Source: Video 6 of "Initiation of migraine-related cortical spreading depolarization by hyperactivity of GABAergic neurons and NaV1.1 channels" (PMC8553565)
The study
The authors work on spreading depolarizations, slow waves of intense depolarization in brain tissue linked to migraine aura. They use mouse brain slices, optogenetics, pharmacology and modelling to ask what part GABAergic neurons and the sodium channel NaV1.1 play in them.

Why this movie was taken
Patterned light lets the authors choose which patch of neocortex is stimulated and place electrodes inside it. The slice is from a 4-6-week-old VGAT-ChR2 mouse, in which channelrhodopsin-2 (H134R) is expressed selectively in GABAergic neurons. Continuous 470 nm blue light is applied to an area of 1.1 mm2 and is not filtered out, so it may be visible in the images. Label-free intrinsic optical signal imaging (transmitted light). Left: raw images, with a K+ sensitive electrode and an extracellular recording pipette labelled. Right: the same field processed to highlight changes in the optical signal; the colours are not a fluorescent marker. Acquired at 5 images/s; printed clock in min:sec, 00:00 to 00:59. Scale bar 250 µm.

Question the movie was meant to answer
Does the optical signal of the slice change during and after local illumination, and if so when, where and how does it evolve?

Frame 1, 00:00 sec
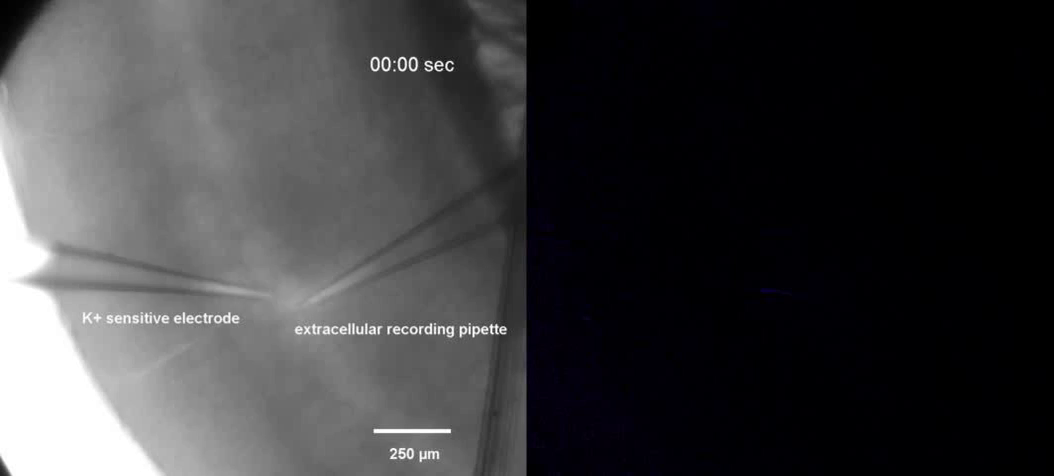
This slice of mouse neocortex is at rest, its cells holding their ion gradients and volume steady. The processed image is almost empty apart from a faint streak at the K+ electrode tip, probably slight movement of the glass edge. The cortical sheet probably runs from the pial surface, at the bright tissue-free bath, toward deeper layers and white matter on the opposite side, and both electrode tips meet within it.

Excitatory pyramidal neurons make up most cortical neurons. GABAergic interneurons, the minority, normally restrain them, and many fire fast using NaV1.1. Each spike releases K+, which Na+/K+ pumps and astrocytes clear. Here only the GABAergic cells carry channelrhodopsin, so blue light will depolarize the inhibitory cells directly. The experiment asks whether driving them hard simply quiets the network, or whether their spiking loads the extracellular space with enough K+ to depolarize all neighbours, the condition thought to ignite spreading depolarization.

Contrast comes from light scattering: when neurons and glia take up ions and water, they swell, the extracellular space shrinks and transmitted light changes. The unchanged signal so far indicates no detectable swelling or wave; it cannot exclude ordinary spiking, and the frame alone does not show whether illumination has begun.

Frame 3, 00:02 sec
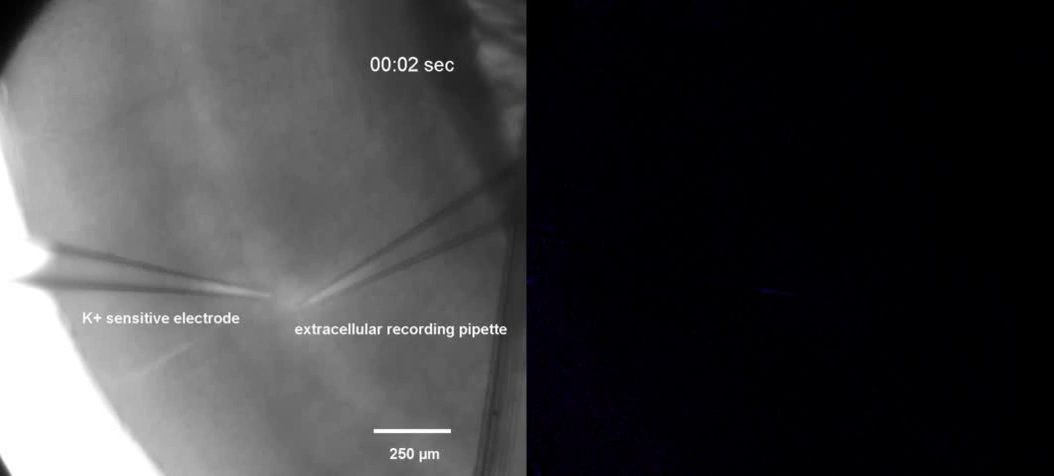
The cortical slice stays in its resting state through these two seconds: the processed image shows no patch of changed scattering in the tissue around the electrode tips or anywhere else, only faint flicker over the bath and the same streak at the K+ electrode. The cells are therefore still holding their volume, with Na+/K+ pumps and astrocytes presumably matching whatever K+ ongoing activity releases.

The raw image does not brighten locally either, so nothing suggests the unfiltered blue light has come on, and the GABAergic neurons are probably not yet being driven. The quiet stretch serves as a baseline: it shows that this slice is not visibly generating a spreading depolarization on its own, or from the electrodes having been pushed into it, so a later change confined to the lit patch could be more confidently tied to interneuron activation.

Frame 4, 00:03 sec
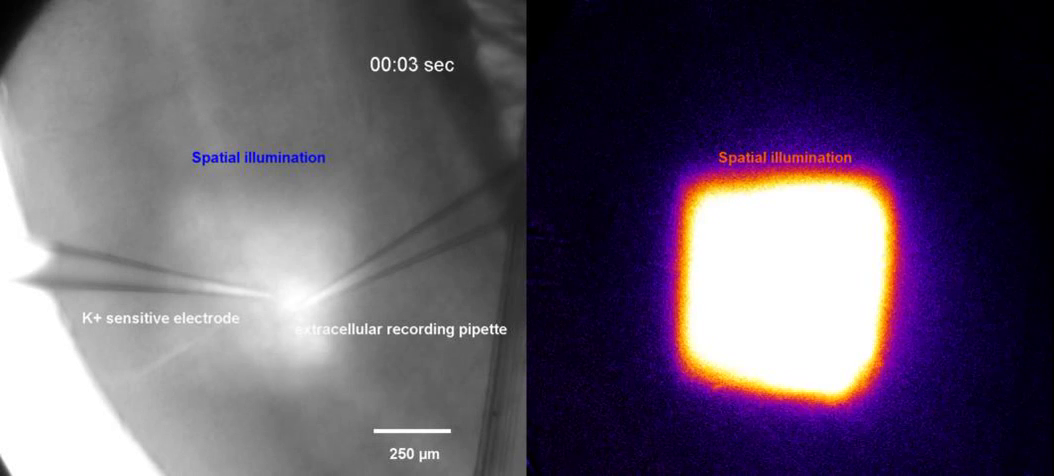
Illumination has begun, so the GABAergic neurons in a defined block of cortex around both electrode tips are now being driven. Blue light opens channelrhodopsin within milliseconds, and the resulting cation inflow should depolarize these interneurons and make them fire, using NaV1.1 in many of them. They probably release GABA onto their pyramidal neighbours while each spike adds K+ to the shared extracellular space. At this early moment the net effect on pyramidal cells is most likely inhibition.

None of that is visible yet. The sharp-edged block appeared all at once between the two frames and is the unfiltered stimulus light, not swelling cells. It saturates the processed image, but the transmitted-light image is saturated only right at the electrode tips, so a scattering change elsewhere in the lit tissue could still be read there. The dim halo is best explained by light scattered through the tissue, which may weakly recruit interneurons, or their processes, just outside the patch. No separate front has left the lit area, so there is no evidence of spreading depolarization so far.

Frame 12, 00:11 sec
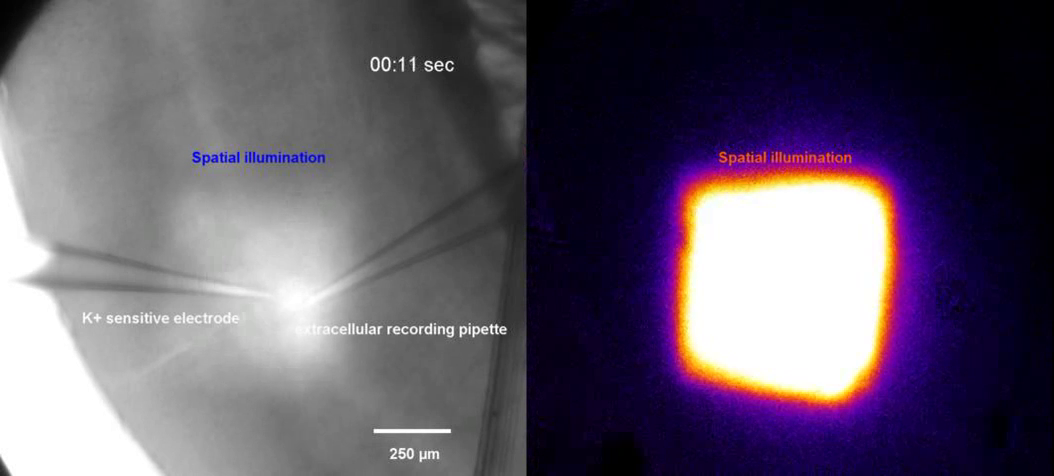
The GABAergic neurons have now been driven for about eight seconds, and neither the lit cortex nor its surroundings shows a spreading response. The patch keeps the same edges, the halo around it does not advance, and the transmitted-light image, unsaturated over nearly all of the patch, shows no growing area of changed scattering inside it. The small dark flecks come and go without forming a front.

Inside the patch, channelrhodopsin current has probably settled from its initial peak to a lower, sustained level that keeps many interneurons firing; in related slices such stimulation did not push them into depolarization block before a wave was triggered [PMC12136302]. Their continued spiking probably raises extracellular K+ around pyramidal cells, while Na+/K+ pumps and astrocytes remove part of it. If release outpaces clearance, K+ will build up over seconds, so a delay before any ignition would be expected.

In mouse neocortical slices, spreading depolarizations triggered by KCl travel at 2.1–2.4 mm per minute, roughly 35–40 µm per second [PMC12136302]. One that began near the patch edge at light onset should have emerged by now.

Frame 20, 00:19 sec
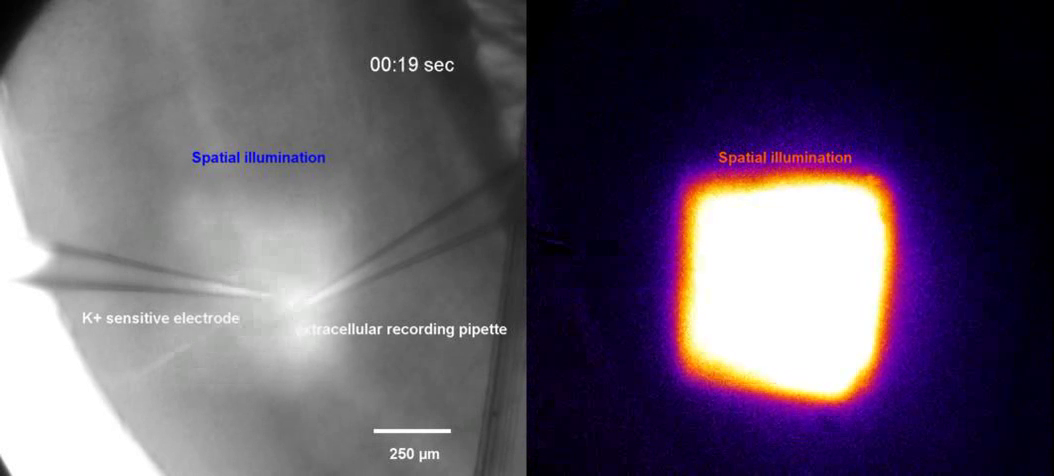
After about 16 seconds of drive to the GABAergic neurons, the cortex outside the lit patch still holds its volume: no front leaves the patch and the halo does not advance. Small dark spots cross the patch margin at 00:13 and 00:15 and are gone within a second, as drifting debris would be, and the brief streaks along the K+ electrode do not persist or spread, so none of these is a tissue response.

In the last second the pial-facing and central parts of the lit patch dim by about a tenth, while the halo barely changes. This is unlikely to be spreading depolarization. Half a millimetre of tissue changes at once, whereas a wave that recruits neighbours through K+ would need many seconds to cover it, and early swelling in slices normally lets more light through rather than less [PMC5736969]. Something passing through the light path, or a brief fluctuation in the stimulus, explains it better.

Interneuron spiking may well be loading the extracellular space with K+, but clearance by pumps and astrocytes is probably still keeping pyramidal cells below the ignition threshold.

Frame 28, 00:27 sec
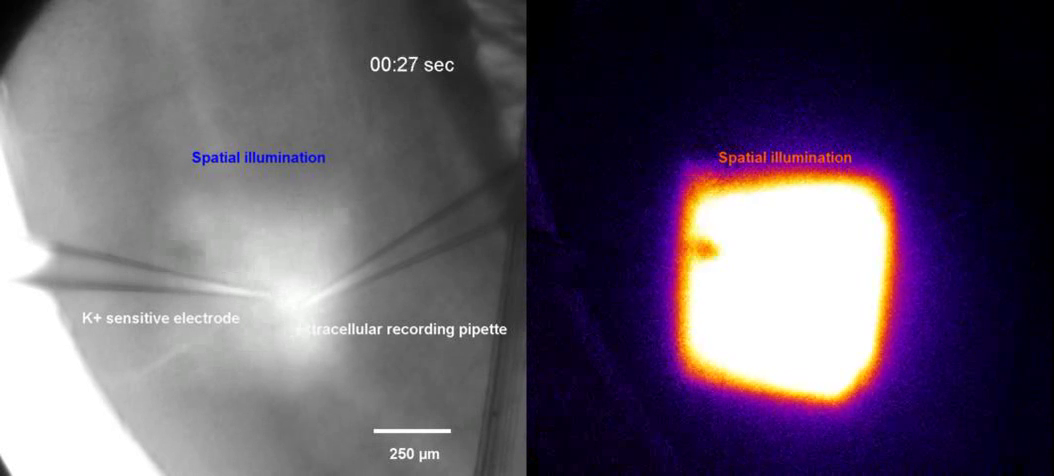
The cortex still shows no spreading depolarization after about 24 seconds of drive to its GABAergic neurons. The dimming of the patch at 00:19 reversed over the next two or three seconds and left no front, so it was not the start of a wave. The halo is unchanged and the lit tissue is otherwise steady.

A discrete dark spot, somewhat over 100 µm across, appears within the last second just inside the pial-facing margin. It is probably debris drifting over the slice. Spots like it crossed the patch margin at 00:13 and 00:15 and left nothing behind, and cells losing their ion gradients should first swell and transmit more light, not less. A real ignition site would also have to grow outward at tens of micrometres per second.

The long silence fits a threshold process. Interneurons probably keep adding K+ with each spike while Na+/K+ pumps and astrocytes remove most of it, and GABA restrains the pyramidal cells whose own firing would speed the accumulation. Nothing in the image yet shows which way that balance is moving.

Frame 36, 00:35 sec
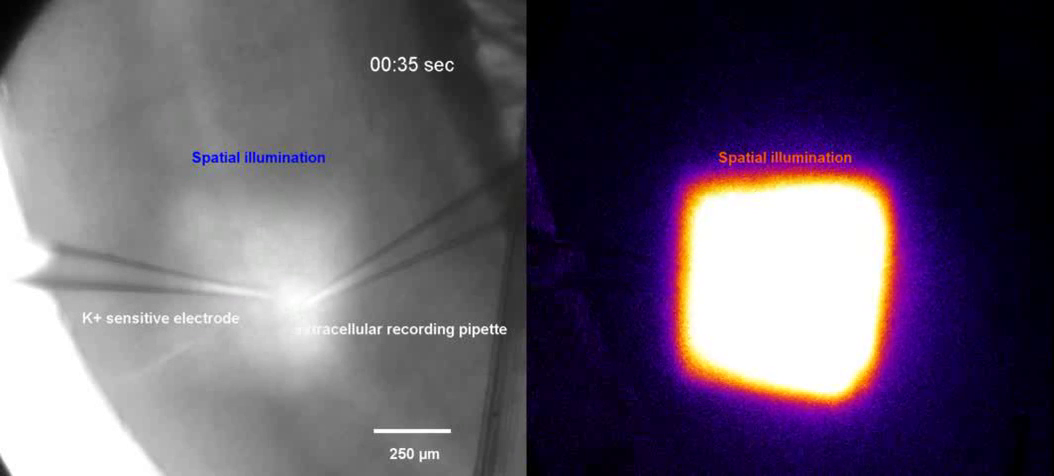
The cortex around the lit patch still shows no spreading depolarization after about 32 seconds of drive to its GABAergic neurons. The dark spot at 00:27 was gone within about a second and left no ring or front, as expected of drifting debris. Cells that lose their ion gradients need far longer than a second to pump them back and shrink. The halo has not widened.

Inside the patch, the transmitted-light image stays flat until the last second. There the tissue just pial of the electrode tips looks very slightly brighter, by a few per cent at most of the stimulus light, at the limit of what can be told from flicker. Slight brightening is what the first swelling cells would produce, so this could be an ignition site only one or two hundred micrometres across, but a single faint frame cannot settle it.

Interneurons are probably still firing, and K+ may be close to the level at which pyramidal cells also depolarize. If that threshold has been crossed, the bright area should expand within seconds; the K+ electrode, whose trace is not shown, would be the better witness.

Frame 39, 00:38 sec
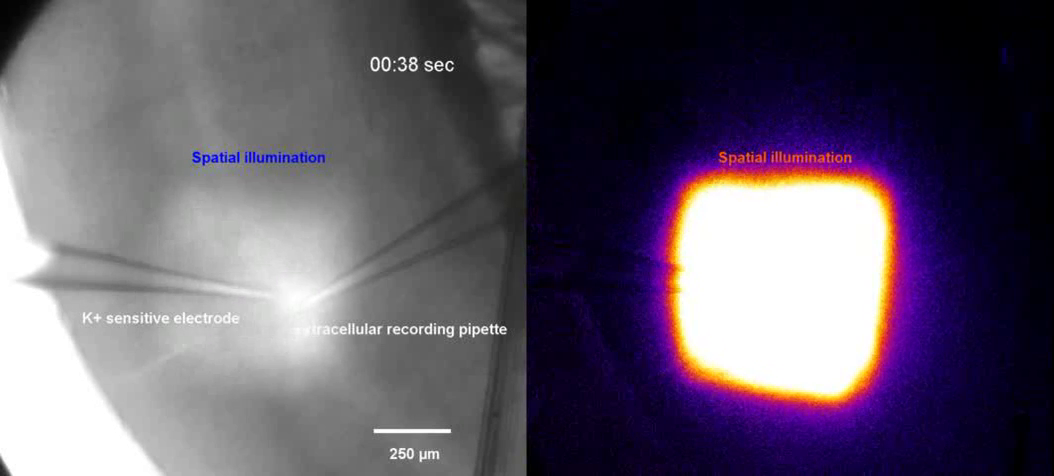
A spreading depolarization has ignited inside the lit patch, about 33 seconds after the GABAergic neurons were first driven, and its cells are swelling. The transmitted-light image, which is not saturated there, shows a C-shaped bright front at 00:36 that opens toward the deep layers and expands in the next two frames. Its radius grows from about 0.2 mm to 0.3–0.4 mm, some 70–80 µm/s. Its pial arm reaches the patch margin in the last two seconds, bowing that margin outward by about 40 µm, while the opposite margin barely moves. The walls of the K+ electrode stand out as dark lines across the bulge, as expected if the tissue brightens and the glass does not.

K+ from interneuron spiking has probably overtaken pumps and astrocytes near the electrode tips, so that pyramidal cells also depolarize and release more K+ and glutamate. Ions and water would then enter neurons and astrocytes, reducing scattering. The tissue beside the K+ electrode tip instead becomes slightly darker as the arc expands, so not all recruited tissue responds by brightening.

The front has barely reached unlit cortex, so the channelrhodopsin drive could still be supporting it.

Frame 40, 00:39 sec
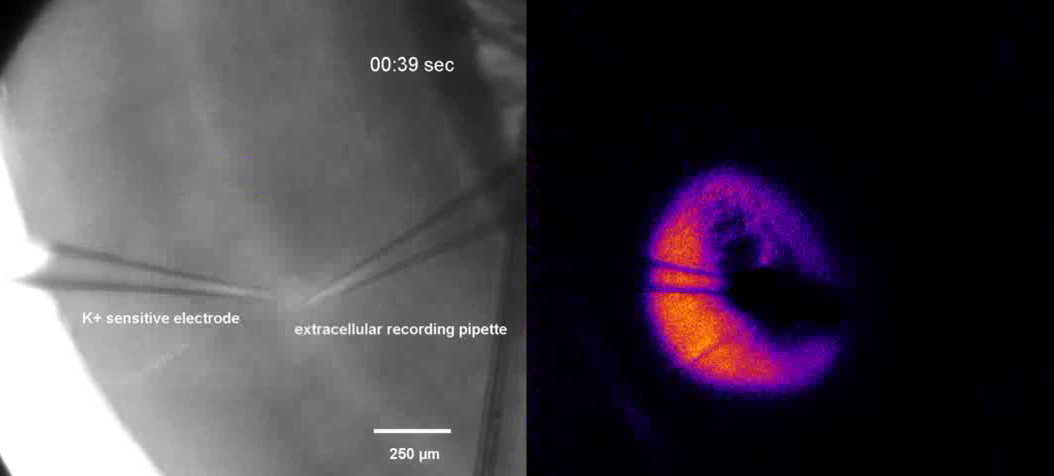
The stimulus light is off, and the spreading depolarization that began under it now stands alone. A ring-shaped wave, roughly 0.7 mm across, lies in the formerly lit tissue, and its pial-facing edge has crossed some 100 µm into unlit cortex. Its growth over the last four seconds, at roughly 50–80 µm/s, traces back to ignition between about 00:33 and 00:35, some 30 seconds after the interneurons were first driven, at a site just pial of the electrode tips.

In the bright rim, neurons and glia are probably depolarizing and swelling, letting more light through. The core around the electrode tips transmits slightly less than it did before the light, so this is a true darkening. Tissue at the K+ tip darkened under illumination without visibly brightening first; in other work, dendritic beading raises scattering in swollen tissue [PMC3137632]. The rim is strongest toward the pia and open toward deeper layers, where propagation or its optical response is probably weaker.

Channelrhodopsin drive to the interneurons has ended. If K+ and glutamate released at the front now sustain it, the ring should keep expanding.

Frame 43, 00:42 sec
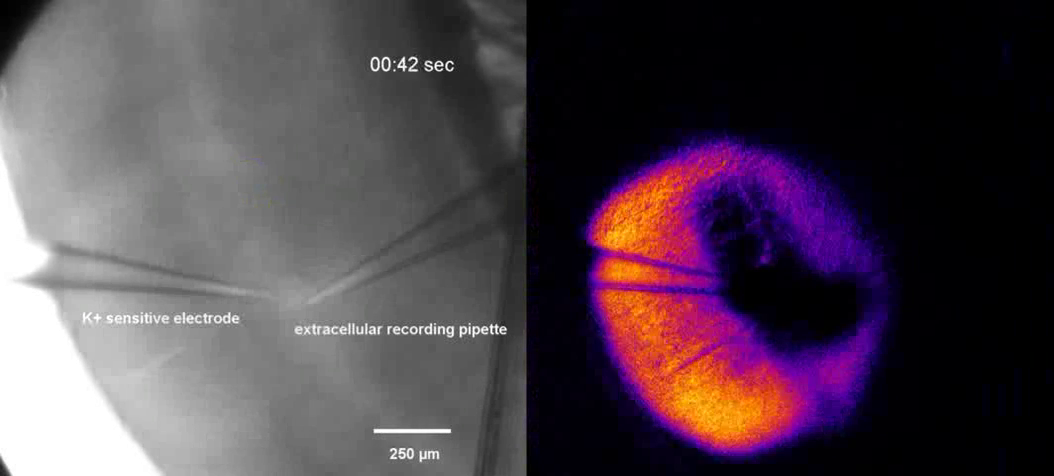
The spreading depolarization now sustains itself: three seconds after the interneurons lost their light drive, the ring has grown from about 0.7 to 1 mm. It advances roughly 60 µm/s toward the pia and 65–70 µm/s one way along the cortical sheet, but only about 35 µm/s the other way. These speeds, about 2–4 mm/min, fit a wave in which depolarized neurons release K+ and probably glutamate, recruiting resting neighbours whether or not they carry channelrhodopsin.

Swelling appears strongest in superficial cortex, where dense dendrites and limited extracellular space may favour it. A faint band now nearly closes the ring on the deep side, so deeper layers are recruited too, with a weaker optical response.

The dark core barely enlarges while the bright rim widens to about 400 µm. Two things happen in it. Right at the electrode tips the tissue stays slightly below its level before the light, and next to them the tissue brightened first and has already lost about a third of that gain in three seconds. So part of the core does behave as a phase trailing the front; the tip zone may add local effects of the glass. Elsewhere most recruited cells remain swollen, with only slight dimming at the inner margin.

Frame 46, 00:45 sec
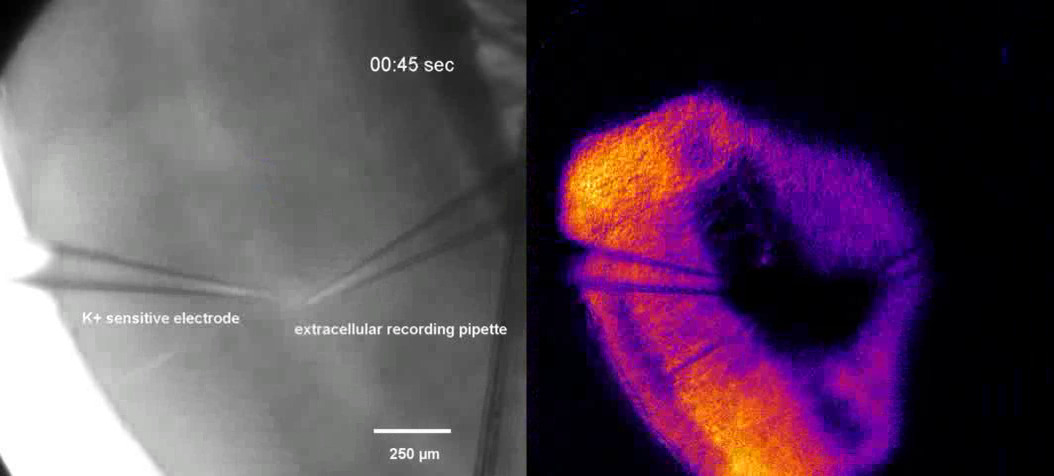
The spreading depolarization has recruited cortex up to the pia and now continues mainly along the cortical sheet in both directions, as strong swelling on either side of the K+ electrode. Near the electrode the front follows the tissue edge and nearly stops, as expected where there are no more neurons or glia to recruit. One lateral front has left the view; the other now moves about 50 µm/s at mid-depth, faster than before, and the deep edge about 40 µm/s. The lateral front's leading tip lies away from the pia, but its brighter superficial part advances slightly faster, about 65 µm/s along the sheet, and is catching up. The tip's lead therefore probably reflects where the wave began more than a difference in excitability between layers.

Behind the fronts, superficial tissue between them loses about a third of its brightening within about three seconds, and a darker patch opens on the deep side. Beaded dendrites or swollen organelles probably raise scattering again; full ionic recovery this soon is unlikely. Deep tissue not yet reached is unchanged, which argues against a drifting baseline and strengthens the trailing-phase reading, although the original core still barely grows.

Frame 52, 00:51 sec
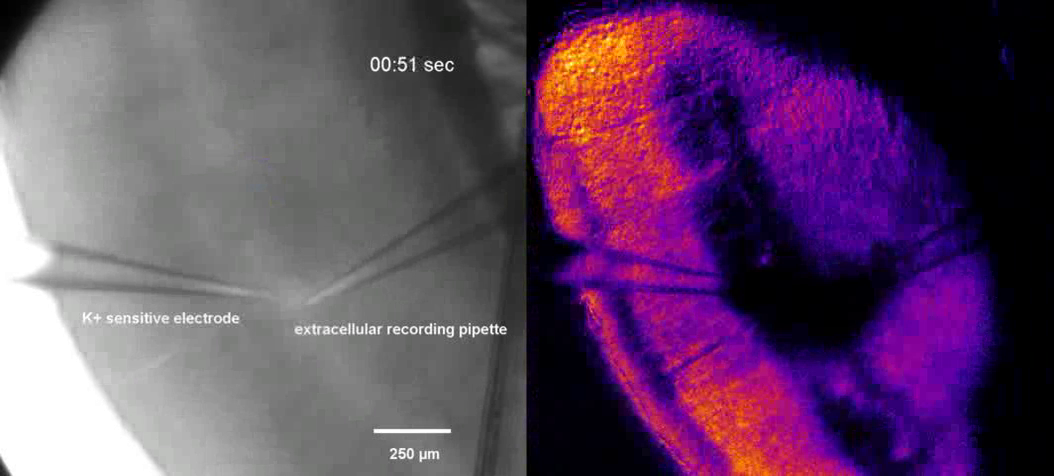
The spreading depolarization is now recruiting deep as well as superficial cortex, still with no light drive. The lateral front runs about 45 µm/s along the sheet at mid-depth and has nearly reached the edge of the view; its superficial part, moving about 60 µm/s, has drawn level with the leading tip. The deep front behaves differently on the two sides of the recording pipette. On one side it keeps going at about 35–55 µm/s. On the other it slows to about 10 µm/s as it meets the darker band that is probably white matter, where fewer neuronal cell bodies and synapses could sustain it.

Behind the lateral front, mid-depth tissue first brightens, then loses nearly half of that gain within a few seconds, as a patch that enlarges, follows the front outward and joins the core. This strengthens the trailing-phase reading: swelling probably gives way to dendritic beading or swollen organelles, which scatter light. In other slices, too, transmittance rises and then falls after depolarization, attributed to swelling and then beading [PMC5736969].

Superficial cells fade but remain well above baseline, and the mid-depth patch stays above it too, so the phases' timing or strength differs with depth, perhaps with layer-specific dendrites and glia. The relief-like texture there suggests slight tissue displacement, which complicates local intensity. Full recovery of ion gradients is unlikely this soon.

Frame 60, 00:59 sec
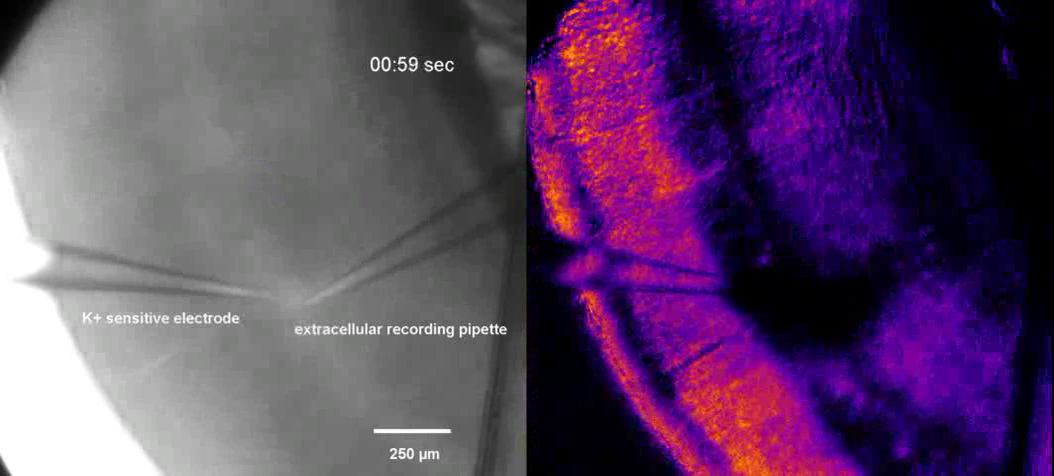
The spreading depolarization has now swept most of the visible cortex, leaving cells in different phases at different depths, and no second wave starts in the 20 seconds without light. The lateral front left the view by about 00:54. The deep front crept on at roughly 30 µm/s, and a weak signal then appears beyond the straight dark line, which is therefore probably a slice-holding thread rather than a tissue barrier. Toward the probable white matter the response weakens and fades.

Behind the lateral front, the mid-depth dark patch extends along the sheet into a band beneath bright superficial cortex, as the trailing phase predicts. A thin pial rim separates from the broader superficial band, matching the other side of the electrode; layer-specific dendrites and glia may explain this, though tissue displacement could add to it. Superficial cells still scatter light abnormally, so pumps and astrocytes have probably not finished restoring ions and volume. The core persists unchanged, leaving its cause unresolved.

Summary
In cortex, K+ released by active neurons is normally cleared by pumps and astrocytes. Here blue light drove only GABAergic interneurons, from about 00:03 to 00:38. For some 30 seconds neither the lit cortex nor its surroundings showed a lasting change; brief dark spots and one dimming at 00:19 were not tissue responses. At 00:36 a C-shaped zone of brighter transmission appeared inside the lit patch, just pial of the electrode tips, and by 00:38 it bowed the patch's pial-facing margin. Its growth traces back to ignition between about 00:33 and 00:35. When the light went off at 00:39 the ring was about 0.7 mm wide. It grew to about 1 mm by 00:42, reached the pia by 00:45 and swept most of the visible cortex by 00:59. Most fronts moved at roughly 30–70 µm/s; KCl-triggered waves in similar slices average 35–40 µm/s [PMC12136302].

Interneuron spiking probably raised extracellular K+ until pyramidal cells depolarized too. K+ and glutamate from recruited cells could then carry the wave without light. Behind the front, mid-depth tissue brightened and then lost about half of that gain, while superficial tissue stayed bright, so recovery was probably incomplete.

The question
Yes, the optical signal changes, both during and after illumination. Nothing lasting is visible at 00:11 or 00:27, and at 00:35 there is at most a faint hint. Between 00:36 and 00:38 a front expands inside the lit patch while the light is still on; it can be read in the transmitted-light image although the processed image is saturated. The ring at 00:39 and 00:42 shows that the wave kept expanding in the dark, and 00:59 shows its depth-dependent aftermath. Ignition is known to within a second or two and to roughly 100 µm, because the first signal is near the noise. Timing and place strongly suggest that illumination triggered the wave, and other movies of the study show waves starting in cortex during continuous light with the stimulus filtered out, or with pulsed light. One slice without a control lacking channelrhodopsin still cannot prove it, and the movie shows neither K+ nor voltage traces.

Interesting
1. Superficial cortex brightens most and stays bright, with a thin pial rim separating from a broader band, while mid-depth tissue dims within seconds. A KCl-triggered wave from the same study leaves a similar rim, groove and mid-depth dark zone, so the layering probably belongs to the wave rather than to the light. Layer-specific dendrites and glia may swell and recover differently, and tissue displacement may contribute. Two-photon imaging of labelled dendrites and astrocytes by layer would test it.

2. A dark core around the electrode tips transmits slightly less light than before stimulation, and this lasts from 00:39 to 00:59. In the KCl wave, tissue at a recording pipette far from the puff also darkens strongly after the front passes, so the core need not mark the ignition site; a response exaggerated around inserted glass is a good candidate, alongside dendritic beading. Confidence in either is moderate at best. Repeating without electrodes and moving the patch would separate them.

3. Ignition takes about 30 seconds, then the wave needs no light. This suggests a K+ threshold, with moderate confidence; modelling of coupled GABAergic and pyramidal neurons also assigns initiation to K+ built up by interneuron spiking [PMC8345895]. Aligning the K+ trace with ignition, varying light intensity and patch area, and blocking spikes with tetrodotoxin or glutamate receptors with antagonists would test initiation and propagation separately.

